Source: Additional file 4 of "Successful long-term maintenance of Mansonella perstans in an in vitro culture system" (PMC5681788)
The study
The authors collect infective third-stage larvae (L3) of the human filarial nematode Mansonella perstans from Culicoides midges fed on an infected donor. They place them, about 4 to 10 per well, on a confluent layer of monkey kidney epithelial cells (LLC-MK2) in DMEM with 10% foetal bovine serum, at 37 °C and 5% CO2, and check them daily.

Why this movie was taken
It is one of four recordings made on culture days 20, 30, 40 and 50; this one is listed as day 50. Single panel, inverted light microscope with a digital camera; no fluorescent marker or drug treatment is described. Listed magnification 4× (the other three 10×); it is unsure whether this fits the view seen. No scale bar, clock or frame interval is given. The file has 1631 frames but only about 408 distinct ones, so many are repeats. Motility in the study was scored from 0 (none), 1 (intermittent head and tail shaking), 2 (whole worm moving on one spot) to 3 (vigorous).

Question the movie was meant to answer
What is the worm's appearance and motility, if any, at this culture day?

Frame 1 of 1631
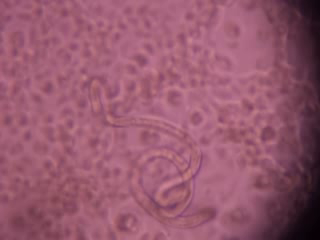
A filarial worm, *Mansonella perstans*, lies on monkey kidney epithelial cells that stand in for its host. It entered culture as an infective L3 from a midge; in a human, such a larva would moult to L4 and then to adult. The feeder cells probably help by releasing soluble factors into the medium: the same cell line prolongs the life of *Loa loa* larvae (PMC5930665), and endothelial cells keep a rodent filaria alive without contact (PMC5115618).

Like other nematodes, the worm has only longitudinal body-wall muscle, which pulls against a pressurised body cavity inside a flexible, tough cuticle. Shortening one side while the opposite side relaxes bends the body, so movement reports working nerves, muscle and energy supply. The recording asks whether these still function on day 50.

The worm looks structurally intact: its outline is smooth and its width fairly even, with no visible rupture or collapse, and a paler internal band probably marks gut or other internal organs. It is looped over itself, with one end folded into a hairpin and the other extending blunt and free; I cannot tell head from tail. These bends suit a flexible living worm, but a dead one can also lie coiled, so motility cannot yet be scored. The feeder cells are out of focus and appear only as dark spots with paler areas between them, so their shape, spread and health cannot be read here.

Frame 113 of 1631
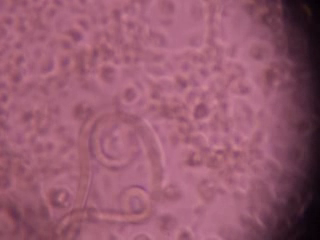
The worm is alive and moving vigorously: its nerves and muscle still drive large bends along the whole body on day 50. The folded end swings away, the loops open into a broad arch, and the animal almost leaves the view before returning as a tight coil, then as a wide loop with curled segments. The feeder cells hold their places through most of this, so drifting medium or a moved dish cannot explain it; only the last shift, when cells and worm are displaced together, is probably the operator following the worm.

Bends of different tightness coexist along the body, suggesting that separate stretches of muscle contract locally rather than the whole worm stiffening. Segments blur while nearby cells stay sharp, so the worm probably also lifts above the monolayer. This fits score 3, though speed is unknown without a frame interval. Since the worm nearly vanished midway and wells hold several, I am assuming the returning one is the same.

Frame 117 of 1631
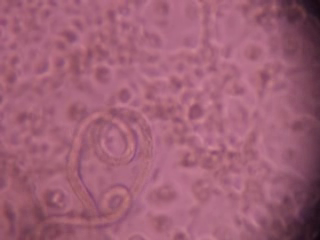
The worm tightens its posture within very few frames, drawing its wide arch into a narrower teardrop. One limb of the arch bows and swings inward, so that its crossing with the lower segment slides toward the small coil, while the opposite limb also moves in and the inner coil closes into a fuller ring. The small coil travels well beyond the slight shift shared by all the feeder cells, so the worm is generating this movement itself.

The curls persist while the limbs between them reshape, supporting local rather than whole-body control of muscle. In *Ascaris* and *C. elegans*, cholinergic motor neurons contract one side while GABAergic neurons relax the other; similar circuitry probably acts here. The bending changes shape without clear net travel, as expected for a worm with little to push against, and nearby cells are not visibly dragged along. The crossing strands make it hard to trace one continuous body, so a second entwined worm cannot be excluded.

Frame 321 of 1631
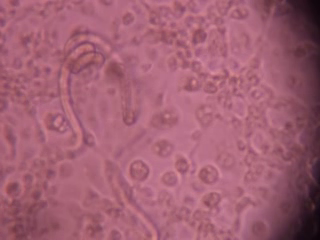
The worm keeps up vigorous whole-body movement, so its nerves and muscle sustain repeated cycles of bending rather than one brief bout. The dish is first moved one way and then back. Once it is still, the feeder cells stay in register while the body throws out a long limb, gathers into linked loops and then opens again. It ends with a tight hook, a nearly straight stretch and another segment running out of view. A deep refocus partway hides worm and cells together, so that moment is not a pause in movement. Straight and curled regions trade places along the body, so the muscle relaxes as well as contracts, arguing against rigid paralysis.

Outside that refocus, parts of the body fade while others stay sharp, supporting the idea that it bends through the medium above the monolayer. This would explain why the rounded, granular cells beneath remain in place. The sustained effort needs ATP, which other filariae make largely by glycolysis; in *Brugia* it is a primary metabolic pathway (PMC6791551). Glucose in the medium probably fuels it here.

The separated segments and a blunt end, or a bend seen end-on, still leave one or two worms possible.

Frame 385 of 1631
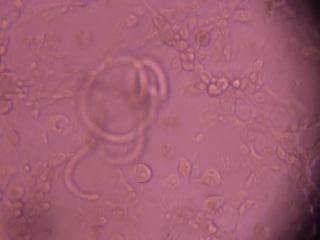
The worm cycles between tight coiling and wide opening, so its body-wall muscle still contracts strongly and releases again without visible fatigue. One stretch winds into a small closed ring, unwinds into a long narrow hairpin, and then the body spreads into a broad loop with a curled free end. The lower segment stays fairly straight for much of this before hooking, again showing local control of bending. It remains near the same feeder cells while the rest sweeps around, so this part may rest on the monolayer; attachment is not shown. This looks like thrashing on the spot rather than travel.

The operator refocuses partway, so the feeder cells' altered look is not a response to the worm. In this plane, several of the compact granular cells show tapered processes, suggesting that they remain attached and spread, while others look round.

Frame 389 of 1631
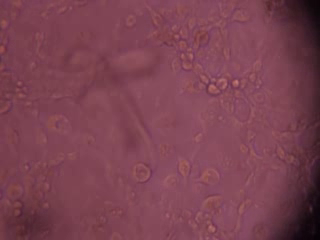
The worm has probably lifted most of its body off the monolayer into the medium while still bending, so its muscle can bend it in depth as well as in the plane of the cells. The broad ring and hooked free end are gone. Blurred loops now sit on either side of a crossing, and a straighter limb slants away, sharpening toward its far end as if tilting down to the cells. The feeder cells keep their places, shapes and focus, so neither a moved dish nor refocusing explains this.

The whole field also dims by about a quarter while the feeder cells stay as sharp as before. The operator or camera was probably changing the light, and the dimming says nothing about the worm. With no frame interval, the speed of this change in posture cannot be given.

The hooked segment I thought might rest on the monolayer has left its place, so it was not lastingly anchored there. Vigorous motility still fits, but the blur hides whether one worm or two is present.

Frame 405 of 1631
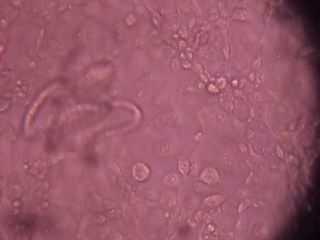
The worm works through a rapid series of whole-body bends, so its neuromuscular system can still reshape almost its entire length. The blurred loops become a twisted hairpin with a free end, then a spiral above linked loops with a hooked end, then a broad ring. Finally, a curved limb and a hairpin sharpen near the plane of the feeder cells. The last change is much smaller, but it does not show a rest or fatigue.

As the focus shifts partway, the spiral sharpens while the feeder cells blur, strengthening the evidence that the body bends above the monolayer. The feeder cells later regain focus in the same places, so these bends are not dish movement.

Brightness falls further and then recovers while these posture changes continue, so the dimming marks no change in the worm's activity. The spiral and separate loops together make two entwined worms more plausible, though a faint strand runs between them and crossings prevent a count. Score 3 still fits.

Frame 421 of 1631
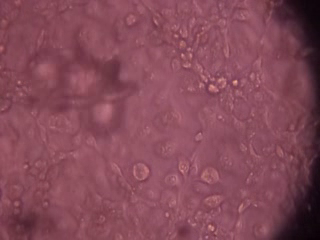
The worm opens wide and then gathers its body up off the monolayer, so its muscle still drives both extension and tight bunching, in depth as well as sideways. It first spreads from the hairpin into broad loops, with one long limb and a hook near the cell plane. The long limb then blurs, leaving the hook briefly sharp, before the whole body becomes a dark, defocused ring and then a compact cluster of loops. The feeder cells stay sharp and in place, so this is not refocusing. Bending probably lifts the body, which would otherwise tend to sink; stirred medium could help carry it, but would not explain the repeated reshaping.

As the worm clears the cells, broad, flat feeder cells with granular centres, probably nuclei, appear intact beneath it. The paler areas between the compact cells are therefore probably covered by thin, low-contrast cells. Score 3 still fits; the blurred cluster cannot settle whether there are one or two worms.

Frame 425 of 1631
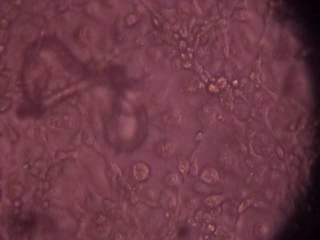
The worm loosens its bunched body almost as soon as it has gathered it, so its muscle can switch quickly from tight coiling to extension. The compact cluster opens into a broad arch on one side and a longer, narrower loop on the other, joined at a dark crossing. A nearly straight limb spans the arch and sharpens enough to show both edges, so this stretch has probably dropped back toward the feeder cells while the loops stay blurred above them. The dark knots at either end of it are probably overlapping strands, or body turning up through the medium.

Opening happens early in the interval, and the posture then barely changes; with so many repeated frames, this is not evidence of a rest. The broad feeder cell beside the straight limb keeps its place and granular centre, so the worm passes over without visibly disturbing it. The two linked loops could still belong to one worm or two.

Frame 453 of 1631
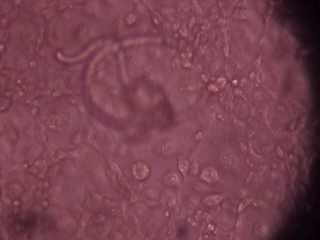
The worm bunches, sweeps out and then holds a wide ring while one end keeps probing, so its muscle can hold one region curled as another bends freely. The linked loops collapse into a dark cluster above the monolayer, then throw out a broad ring whose far side reaches the small rounded feeder cells without displacing them. The ring keeps its outline for about ten frames while the free end goes on changing place, so this is a real hold of one region rather than repeated images. Its far side then grows faint, probably leaving focus.

A free end appears beside the ring, is lost from view, then reappears in a shallow S, sharp together with the ring's upper arc. Its neighbouring opposite bends imply that muscle on opposite sides is shortened in adjacent stretches, probably under local motor-neuron control. This end is slender, but I still cannot tell head from tail.

The bunched loops stay blurred while the end and upper arc sharpen, so the body again spans some depth. Several strands meet at the top of the ring, keeping two entwined worms possible. Score 3 still fits.

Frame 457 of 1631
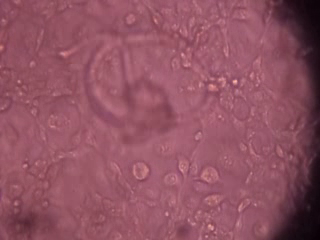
The worm largely holds its posture over this short step: the curved side of the ring, the limb crossing it and the dark bunched loops stay nearly in place. This could be a single new image, so it shows neither rest nor fatigue.

The main change is a refocus onto the monolayer. Feeder cells sharpen across the field while the worm's upper arc blurs, which places that arc above the cells. The S-shaped free end is still extended and can be followed to a bright, tapered tip that has shifted only slightly, so no stroke is shown here.

A faint curve still continues around the ring's far side, so the ring is probably complete but tilted in depth. The feeder cells below keep their outlines, and a broad cell shows a granular central body, with no visible damage from the thrashing.

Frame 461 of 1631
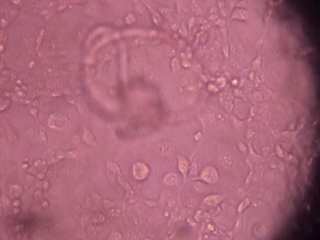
The worm flexes its free end sharply inward while most of the body holds its posture, so muscle near one tip can act almost independently of the rest. The end that reached out beyond the ring now seems to curve back over the ring's upper shoulder, where two strands run side by side around a small gap. The swing is complete almost at once, and the new posture then barely changes.

The bright tapered tip has left its place while neighbouring feeder cells stay put, so the worm made this stroke. Muscle on the inner side of the bend probably shortened as the opposite side relaxed.

The ring's lower curve and the crossing limb stay nearly in place, while the dark loops shift only slightly and remain blurred above the monolayer. Whether this end is head or tail, and whether a second worm is present, remains unresolved.

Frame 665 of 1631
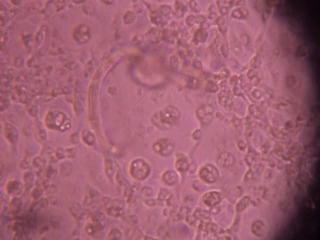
The worm keeps reshaping its whole body, so its nerves and muscle still sustain vigorous bending. The inward-bent end first swings back out beyond the ring as a hook, then the body gathers into a tighter arc with blurred loops above the monolayer. After a full refocus it appears as two separated sets of loops, then as a straight limb with coils. It ends as a long, smooth curve joined to a small raised loop, so tight coiling and near-straightening still alternate.

The long curve is now sharp with the feeder cells, so this stretch has probably come down close to them. A darker core between paler margins is probably the internal organs inside the body wall, consistent with an intact body.

The feeder cells keep their places. In this focus many granular bodies, the largest wider than the worm, show several inclusions. Some lie exactly where compact cells, round or with tapered processes, stood in the earlier focus, so these are whole cells on the flat layer and not nuclei; in them the inclusions could be granules or vacuoles. Another sits centrally inside a broad cell and is more likely a nucleus with nucleoli. One or two worms remains unresolved; score 3 still fits.

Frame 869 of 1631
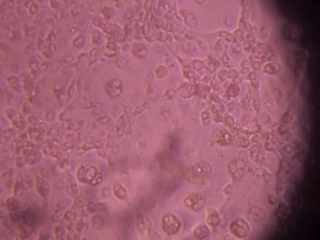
The worm runs through another series of whole-body bends and ends lifted well off the monolayer, so its muscle still drives strong shape changes in depth. After the dish is shifted, the body packs into parallel folds, opens into an arch beside a tight ring, then stretches into a chain of ring, loops and hairpin. It throws one long limb out toward the granular cell cluster, ending in a distinct tip, and draws it back while the rest stays folded. It then partly blurs, refolds into an S with a small coil, and finally becomes a dark, smeared shadow. The feeder cells stay sharp and in place, so the shadow is the body far above focus, not a worm breaking down. Bending probably raises it, perhaps helped by the medium it stirs.

Before that, the lowest limb came sharp near the cells and showed a granular interior, again consistent with intact organs. The ring also swept over a cluster of small rounded feeder cells, which remains in place afterwards, so the contact, if any, was light.

The chain contains many strands, but crossings still prevent telling one long worm from two. Score 3 still fits.

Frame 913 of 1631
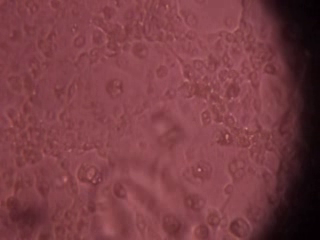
The worm brings part of its body back down and keeps folding and unfolding, so the dark shadow was a living, intact body above focus. A long limb with smooth, continuous margins sharpens near the feeder cells, straight toward one end and curved below. It gives way to twisted loops, a broad arch, a nearly straight stretch joined to a descending limb, then a ring crossed by another limb. The body ends as blurred, roughly parallel strands with a small loop above, again lifted off the monolayer.

The feeder cells hold their places and the inclusions in their granular bodies persist, so the worm powers these changes. The late dimming affects the whole field and is no sign of weakening. The worm reworks its posture over much the same cells, which alone would satisfy score 2; the repeated, whole-body reshaping favours 3, though its true speed is unknown.

An arc briefly seen apart from the twisted loops could be the same body passing out of view, or a second worm.

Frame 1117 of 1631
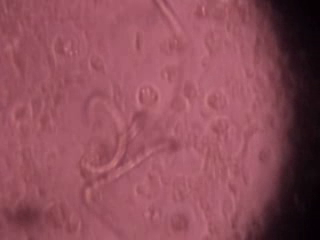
The worm alternately bunches and reaches out, and its reworking now carries most of the body away from the cells it had been thrashing over. The raised strands become linked loops, then a blurred cluster. From this the body throws out a long S-shaped limb whose hooked end reaches the granular feeder-cell cluster; the limb curls back beside a wide ring, and soon only a slender, straight stretch remains in view. The cluster keeps its place throughout.

The operator then moves the dish to follow the worm. Feeder cells recognisable from before shift together, and their softer look is not damage. The body, now a hook beside a straight limb, lies mostly over cells that had been out of view, several body widths from where it started. In *Loa loa* cultures scored on a similar scale, score 3 means whole-body shaking with migration from one spot (PMC5930665), so this displacement strengthens it. Drift of a raised body could contribute, and directed crawling is not shown.

Dark knobs end two stretches, probably where the body turns out of focus. Another limb leaves the view, perhaps joined by a faint blurred stretch, so one or two worms remains unresolved.

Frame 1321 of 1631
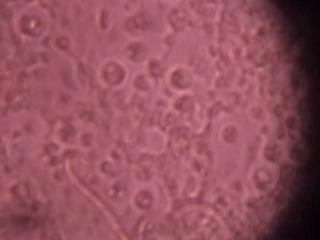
The worm keeps coiling, folding and extending while its body works further from the cells it lay over, so its neuromuscular system still powers large movements. The hook and straight limb become a wide oval loop with a blurred limb above it. The body then gathers as parallel folds at the edge of the view, spreads into a faint ring and tightens into a smaller one packed with strands. Once the first dish move has ended, the feeder cells hold their places through this sequence, so the displacement belongs to the worm; only then does another modest dish shift bring more of its surroundings into view. Finally a long, slender limb reaches a group of granular cells near its new position, not the cluster it touched before, which is now out of view behind it. The worm has therefore not turned back. A faint arc lies apart from the limb, so one or two worms remains unresolved.

With the worm clear, one broad feeder cell shows a continuous margin around a single central body with inclusions, most likely a nucleus with nucleoli. This strengthens my earlier reading of such central bodies, though not of every granular body. The later halos around cells follow refocusing, not cell rounding. Score 3 still fits.

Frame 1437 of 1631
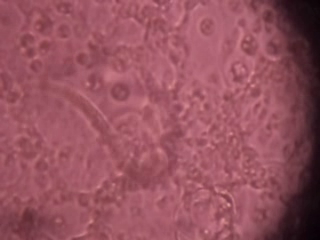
The worm keeps cycling between coiling and extension, so its neuromuscular system still powers whole-body movement. After the dish is moved, folded strands become a wide ring with a separate slender limb, then a long S with a hairpin. The body blurs above the monolayer, winds into a compact spiral with linked loops, and opens again into a curved limb joined to raised, bunched loops. Feeder cells hold their places through these last changes.

The dish movement also reveals a thin-lined, coil-like object, four to five worm widths across, that stays with the feeder cells and keeps its shape while the worm thrashes nearby. It is sharp while the feeder cells are soft, so it stands somewhat above them. Its lines are much thinner than the worm, and its transparent, wrinkled look could fit a cuticle cast at a moult, but a swollen dead cell, a dead larva or debris remains possible. It lies too far from the faint arc in my last note to be that arc.

When the active worm is tightly wound, no other moving strand is visible, which favours one active animal without proving it. Score 3 fits this worm, not the coil.

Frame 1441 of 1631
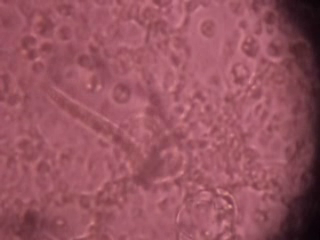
The worm straightens one stretch of its body while the neighbouring loops stay folded, so muscle in adjacent regions is again doing different things at once. The curved limb becomes nearly straight and its inner end swings toward the loops, which also shift and gather into a denser crossing. The feeder cells move only slightly together, far less than the limb. Muscle on the inside of the old curve has probably relaxed, with opposing muscle, body-cavity pressure and cuticle recoil straightening it.

Both margins of the limb are now clear around a darker core, again consistent with an intact body. A blurred strand now rises beyond the crossing, so part of the worm remains above the monolayer. The limb narrows at its far end, but a tip and a stretch leaving focus look alike here.

The small thin-lined coil shifts only with the feeder cells and keeps its shape, supporting a passive object; whether it is cast cuticle remains open. This step may hold one new image, so its speed cannot be judged.

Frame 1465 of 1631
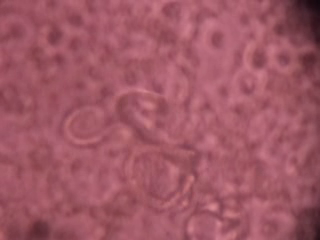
The worm folds one stretch into a very tight bend and then eases it into a rounded loop, so its muscle still bends the body sharply and releases it, and the cuticle recovers without a lasting kink. The straight limb first bows and draws inward, and the body becomes a broad arch, then a narrow V with a bright apex. That apex becomes a slender loop that rounds out beside a new hook, while strands below gather into a wider ring. Inner-side muscle probably tightened the V, then relaxed as body-cavity pressure and cuticle recoil opened it.

The operator refocuses early on. Feeder cells blur while the V sharpens, placing that part of the worm above the monolayer. The feeder cells' slight shared drift cannot explain the reshaping.

The thin-lined coil softens together with the feeder cells, so it probably lies below the raised worm; its own movement is not shown. Strand crossings still prevent a firm count, and score 3 still fits.

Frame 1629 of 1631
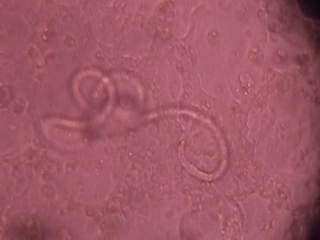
The worm is still thrashing at the end of the recording, so its nerves, muscle and energy supply continue to support whole-body movement on day 50. The tight loops open into a broad ring, gather above the monolayer until only short stretches stay sharp, then spread into another ring near the feeder cells. Finally, one end curls into a smooth hook while the rest forms raised, blurred loops. The operator refocuses along the way, but the feeder cells hold their places, so the worm makes these bends.

The hook ends in a slender tip with smooth margins, consistent with an intact cuticle. In the ring just before it, the body runs unbroken from one end for at least about twenty body widths before it crosses itself, and in the last posture it can be followed from the tip into the crossing loops. Such a long body can make many strands by itself, which favours one active worm without proving it.

With the monolayer in focus, the thin-lined coil shows mainly one curved border with granules beside it, but it stays in place. It was crisp while the cells were soft, so a flat feeder-cell border alone does not explain it; a cast cuticle, a dead cell or debris all remain open. Score 3 remains the best fit, though true speed is unknown and neither moulting nor developmental stage can be read here.

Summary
*Mansonella perstans* moves by shortening longitudinal body-wall muscle against a pressurised body cavity and flexible cuticle. In *C. elegans*, cholinergic motor neurons excite one side and, through GABAergic neurons, relax the other (PMC2787625); similar control is likely here. Times are frame numbers only.

At frame 1 the worm lay looped and intact. By frame 113 it was bending along its whole length, and it kept alternately coiling, folding and straightening until frame 1629. Neighbouring stretches often acted differently: around frame 461 one tip swung inward while most of the body held its posture. The body repeatedly rose above the monolayer (frames 389, 421, 869) and returned near the cells (frames 665, 913). Between about frames 900 and 1320 it also worked away from the cells it had been over, by very roughly 15 to 20 body widths once dish moves are allowed for, and then stayed near its new place. Dish moves, refocusing and lighting changes occurred, but feeder cells staying in place between them show that the worm powered the bends. Its energy probably comes largely from glycolysis, as in other filariae. No lasting decline in movement was visible.

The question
The movie answers this clearly for activity and partly for appearance. On the listed day 50, at least one worm is alive, with smooth margins, a darker core consistent with internal organs, and no visible rupture (frames 1, 665, 1441, 1629). Whole-body bending recurs from frame 113 to 1629, best matching score 3, vigorous. Score 2 is less likely given the large reshaping and the change of place, since a similar scale for *Loa loa* larvae reserves score 3 for shaking with migration (PMC5930665). Drift of a raised body could add to that displacement, and true speed is unknown because there is no frame interval. The movie cannot give developmental stage, moulting, absolute size or the proportion of worms surviving; a thin-lined object beside the worm (frame 1437) could be a cast cuticle, a dead cell or debris. Crossing strands leave a second worm possible. However, the body is long for its width (at least about twenty widths before it crosses itself near frame 1606), and in the day-40 recording one continuous coiled strand makes many turns, so many strands alone do not imply two worms.

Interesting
1. The worm bends in depth, lifting much of its body off the cells (frames 389, 421, 869). This could mean that it needs little contact with the feeder cells and uses mainly what they release. I am confident of the lifting, but the meaning is a guess. For the rodent filaria *Litomosoides sigmodontis*, endothelial cells behind a porous membrane keep microfilariae alive as well as direct co-culture, and their conditioned medium extends adult survival (PMC5115618). The same two tests with LLC-MK2 cells and *M. perstans*, plus side-view imaging, would show whether this holds here.

2. One tip can flex while most of the body holds its posture (frames 457 to 461), suggesting regional motor control. I am moderately sure, because focus and crossings limit tracing. Timed, high-speed midline tracking could measure it; cholinergic and GABAergic drugs could probe the circuit.

3. Some feeder cells are broad and flat with one central body, probably a nucleus with nucleoli (frames 457, 1321), about as wide as the worm or wider. Other granular bodies are whole compact cells, some round and some with tapered processes, lying on this layer (frames 385, 665). The broad cells could be enlarged, ageing or polyploid cells that still support the worm; their state is uncertain. DNA staining, senescence and viability assays, and worm-free wells of equal age would help.

